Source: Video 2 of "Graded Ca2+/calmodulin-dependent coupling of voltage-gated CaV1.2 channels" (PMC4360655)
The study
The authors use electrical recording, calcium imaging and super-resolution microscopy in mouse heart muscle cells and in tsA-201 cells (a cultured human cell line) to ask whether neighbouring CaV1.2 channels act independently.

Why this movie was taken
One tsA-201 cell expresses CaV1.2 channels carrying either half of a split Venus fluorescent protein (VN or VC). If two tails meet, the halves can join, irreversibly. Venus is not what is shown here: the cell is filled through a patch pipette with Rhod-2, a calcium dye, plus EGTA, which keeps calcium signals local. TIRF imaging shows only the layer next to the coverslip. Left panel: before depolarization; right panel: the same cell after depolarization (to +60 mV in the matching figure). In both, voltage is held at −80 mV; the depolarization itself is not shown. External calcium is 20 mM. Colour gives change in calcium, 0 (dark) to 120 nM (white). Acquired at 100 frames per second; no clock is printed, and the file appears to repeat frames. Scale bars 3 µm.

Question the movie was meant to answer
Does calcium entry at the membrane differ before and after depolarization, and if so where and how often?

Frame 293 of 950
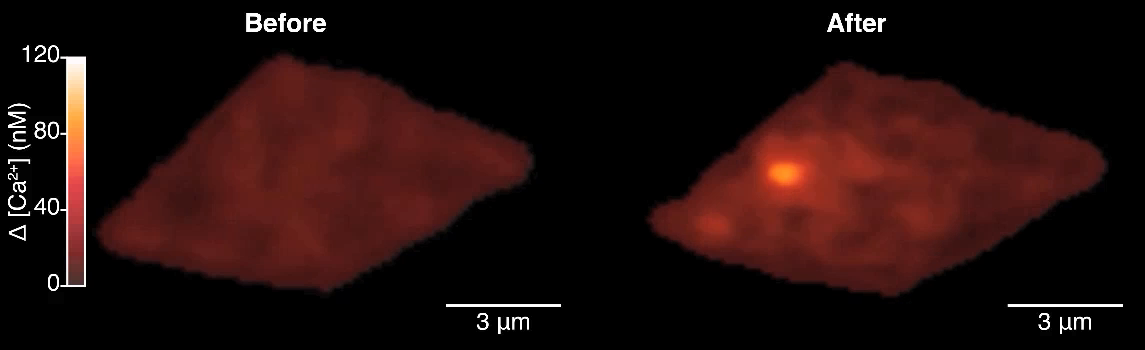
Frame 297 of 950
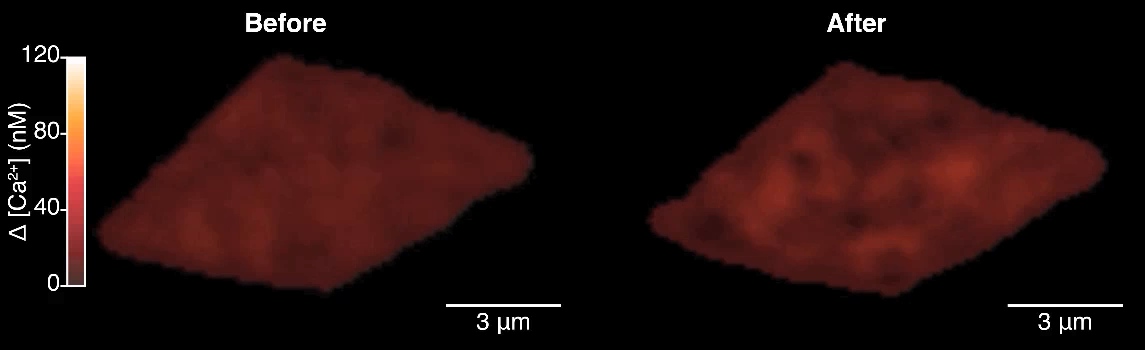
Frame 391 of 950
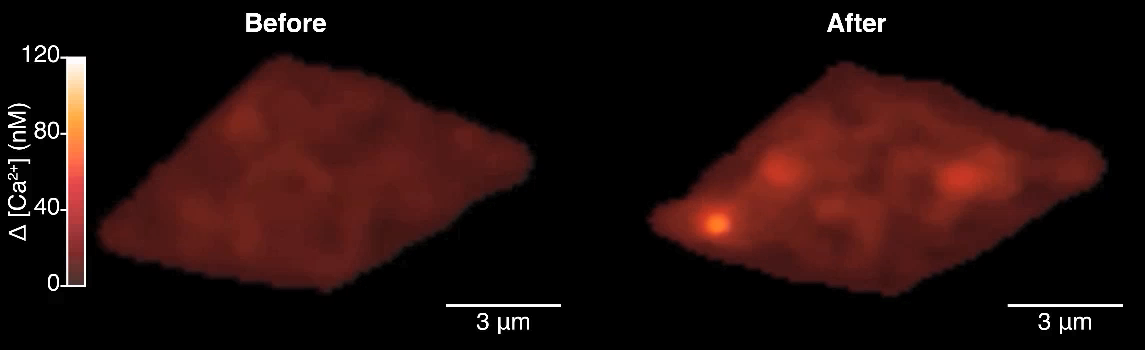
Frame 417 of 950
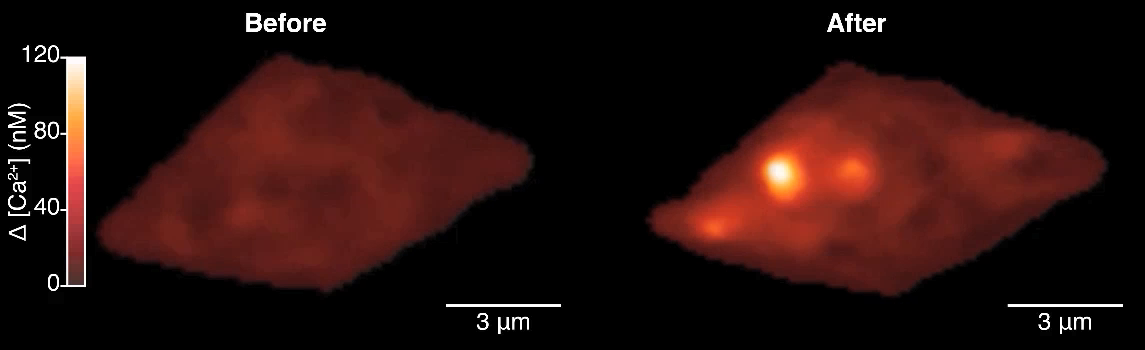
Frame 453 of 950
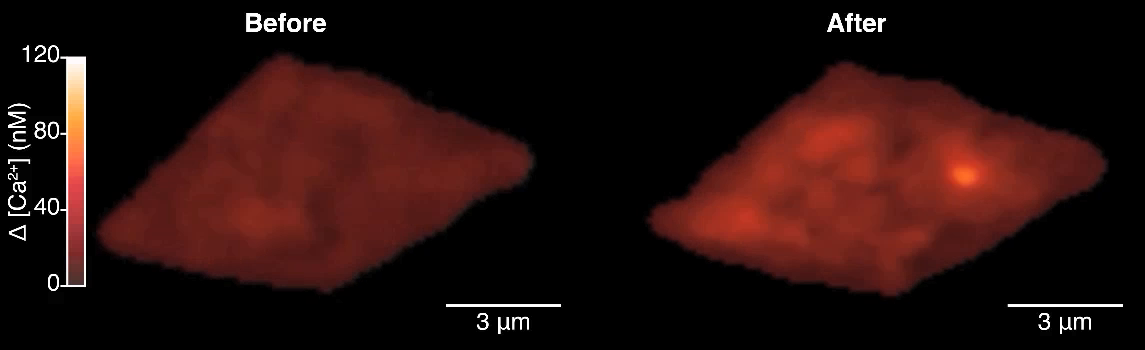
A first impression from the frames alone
The most active cluster becomes a local calcium minimum when it falls silent. When the pointed-end channels stop admitting calcium, the membrane at their position is often not just back to background but dimmer than its surroundings. A compact dark spot lies within roughly 0.2-0.3 µm of the cluster centre in frames 297, 551, 651 and 949, all during silences after recent activity there. The notes call these moments background or silent and do not mention a dip. One reading is that local extrusion, for example by the plasma membrane calcium pump, or buffering overshoots after a burst. A duller but important reading is that the baseline fluorescence was estimated while the site was active, so the zero is set too high there. In that case, amplitudes and channel counts at this site are underestimated and some weak openings are hidden. Dark patches also occur elsewhere and the dip is not in every silent frame, so chance is not excluded.

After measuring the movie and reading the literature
Dark spot at busiest calcium cluster: likely processing
When the busiest calcium channel cluster briefly goes quiet, its spot can look darker than the surrounding membrane, most likely because of how the movie's zero level was set and extra noise there, although this cannot be proved without the raw data.

What decides the cause, recomputing from raw Rhod-2 with a silent baseline, could not be run. The dark spot is seen; its cause is inferred.

The first reader saw that the pointed-end cluster, when silent, is darker than its surroundings. In all four named frames it is among the darkest 0.2-1.4% of comparable pixels. Choosing dark frames would favour this, so I also measured frames without choosing them: the 34 whose neighbours are both below zero. The tip averages -14.4 and 0 of 800 control pixels are as low. Much of that is one long silence, frames 645-661, where contrast averages -40 and the lowest control is -15; without it the mean is -7. None of the five other clusters in the panel does this.

In the cardiomyocyte movie, 3 of 5 busy clusters pass the same test, one is borderline, and one that almost never closes does not. Altogether 4 of 11 clusters in two cells, so this is not a rule for active clusters. The Before panel has no compact hole there.

Is it an overshoot after bursts? Depth is unrelated to the previous 200 ms of activity, and the average over 23 burst ends is no darker than controls. Strong dips come before the site's large bursts. But the test is weak: only 2 of the 23 ends stay quiet for 50 ms, and both dip. Dark frames also deepen for about 100 ms after a burst and then seem to recover, on five late frames. Overshoot is unlikely, not excluded.

A reference image containing some of the cluster's own calcium would leave a hole of the sparklet's width, as observed. Against a fixed offset, the silent level varies, frames 803-863 show only about -10, and no averaging window flattens the panel. Quiet fluctuation at the tip is twice that of controls, so noise or calibration gain is a serious rival. Some dips reach the black floor, so their depth is clipped.

The paper neither mentions nor plots the dip in what I read. Figure 5A does not trace this cluster, and the traces in Figures 1D and 5A show no obvious dip. Activity leaking into a baseline is already known (PMC10567899). What is left is a possible example in one movie pair: a caution about the display zero at this site. Effects on channel counts were not tested.

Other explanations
Larger noise or calibration gain at busy sites: about 30%. For: quiet frame-to-frame SD 33 versus 17 in controls, which also includes small openings. Against: the selection-free means are negative at 4 of 11 clusters and 645-661 lasts nine decoded frames. 
Extrusion or buffer overshoot: about 12%. For: dark frames deepen with time since a burst (-12 at 10-40 ms, -29 at 70-120 ms, -22 at 120-200 ms, -8 beyond 200 ms, n=5; rho -0.20, p 0.045), the shape a slow undershoot would have. Against: no relation to prior activity; early dips precede large bursts; burst-end average over 23 ends gives -10 versus -14 in controls. That average is weak: only 2 of 23 ends are followed by 50 ms without reopening, and those two do dip (-12, -29). Site a, with the biggest burst, has no dip. 
Chance or choice of dark frames: about 5%. Ring brightened by spread calcium: minor; the disc itself falls to 12 versus cell median 153. Fixed dim structure or edge: about 3%; site lies 31 px inside the edge, but two of the three dipping Video 1 clusters lie only 12 px from an edge.

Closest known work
PMC10567899 (opened by keyword), nearest: baseline estimation for calcium fluctuations; says one filter builds long-lasting elevations into the estimated baseline. Same principle; it does not describe a dark hole at a channel cluster. What is left is only a possible example in this movie. PMC4337616 (opened by keyword): TRPV1 sparklets, warns that variable background needs subtraction; no dip in passages read. PMC3974850 (opened by keyword): bladder L-type sparklets as F/F0; no dip in passage read. PMC4360655: source paper, opened.

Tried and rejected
Exact colour-bar inversion was poor, so display units were used. Contrast percentiles in Video 1 were confounded by broad sparklets in the ring. My earlier count of four dark holes in Video 1 came from frames chosen for darkness; random pixels treated the same way also give holes (mean -29), so it was replaced by the selection-free test, giving 3 of 5. Search for a flat reference window found none. Burst-end average has little power (2 clean ends). Even-numbered frames were not decoded; timing assumes each frame is repeated.

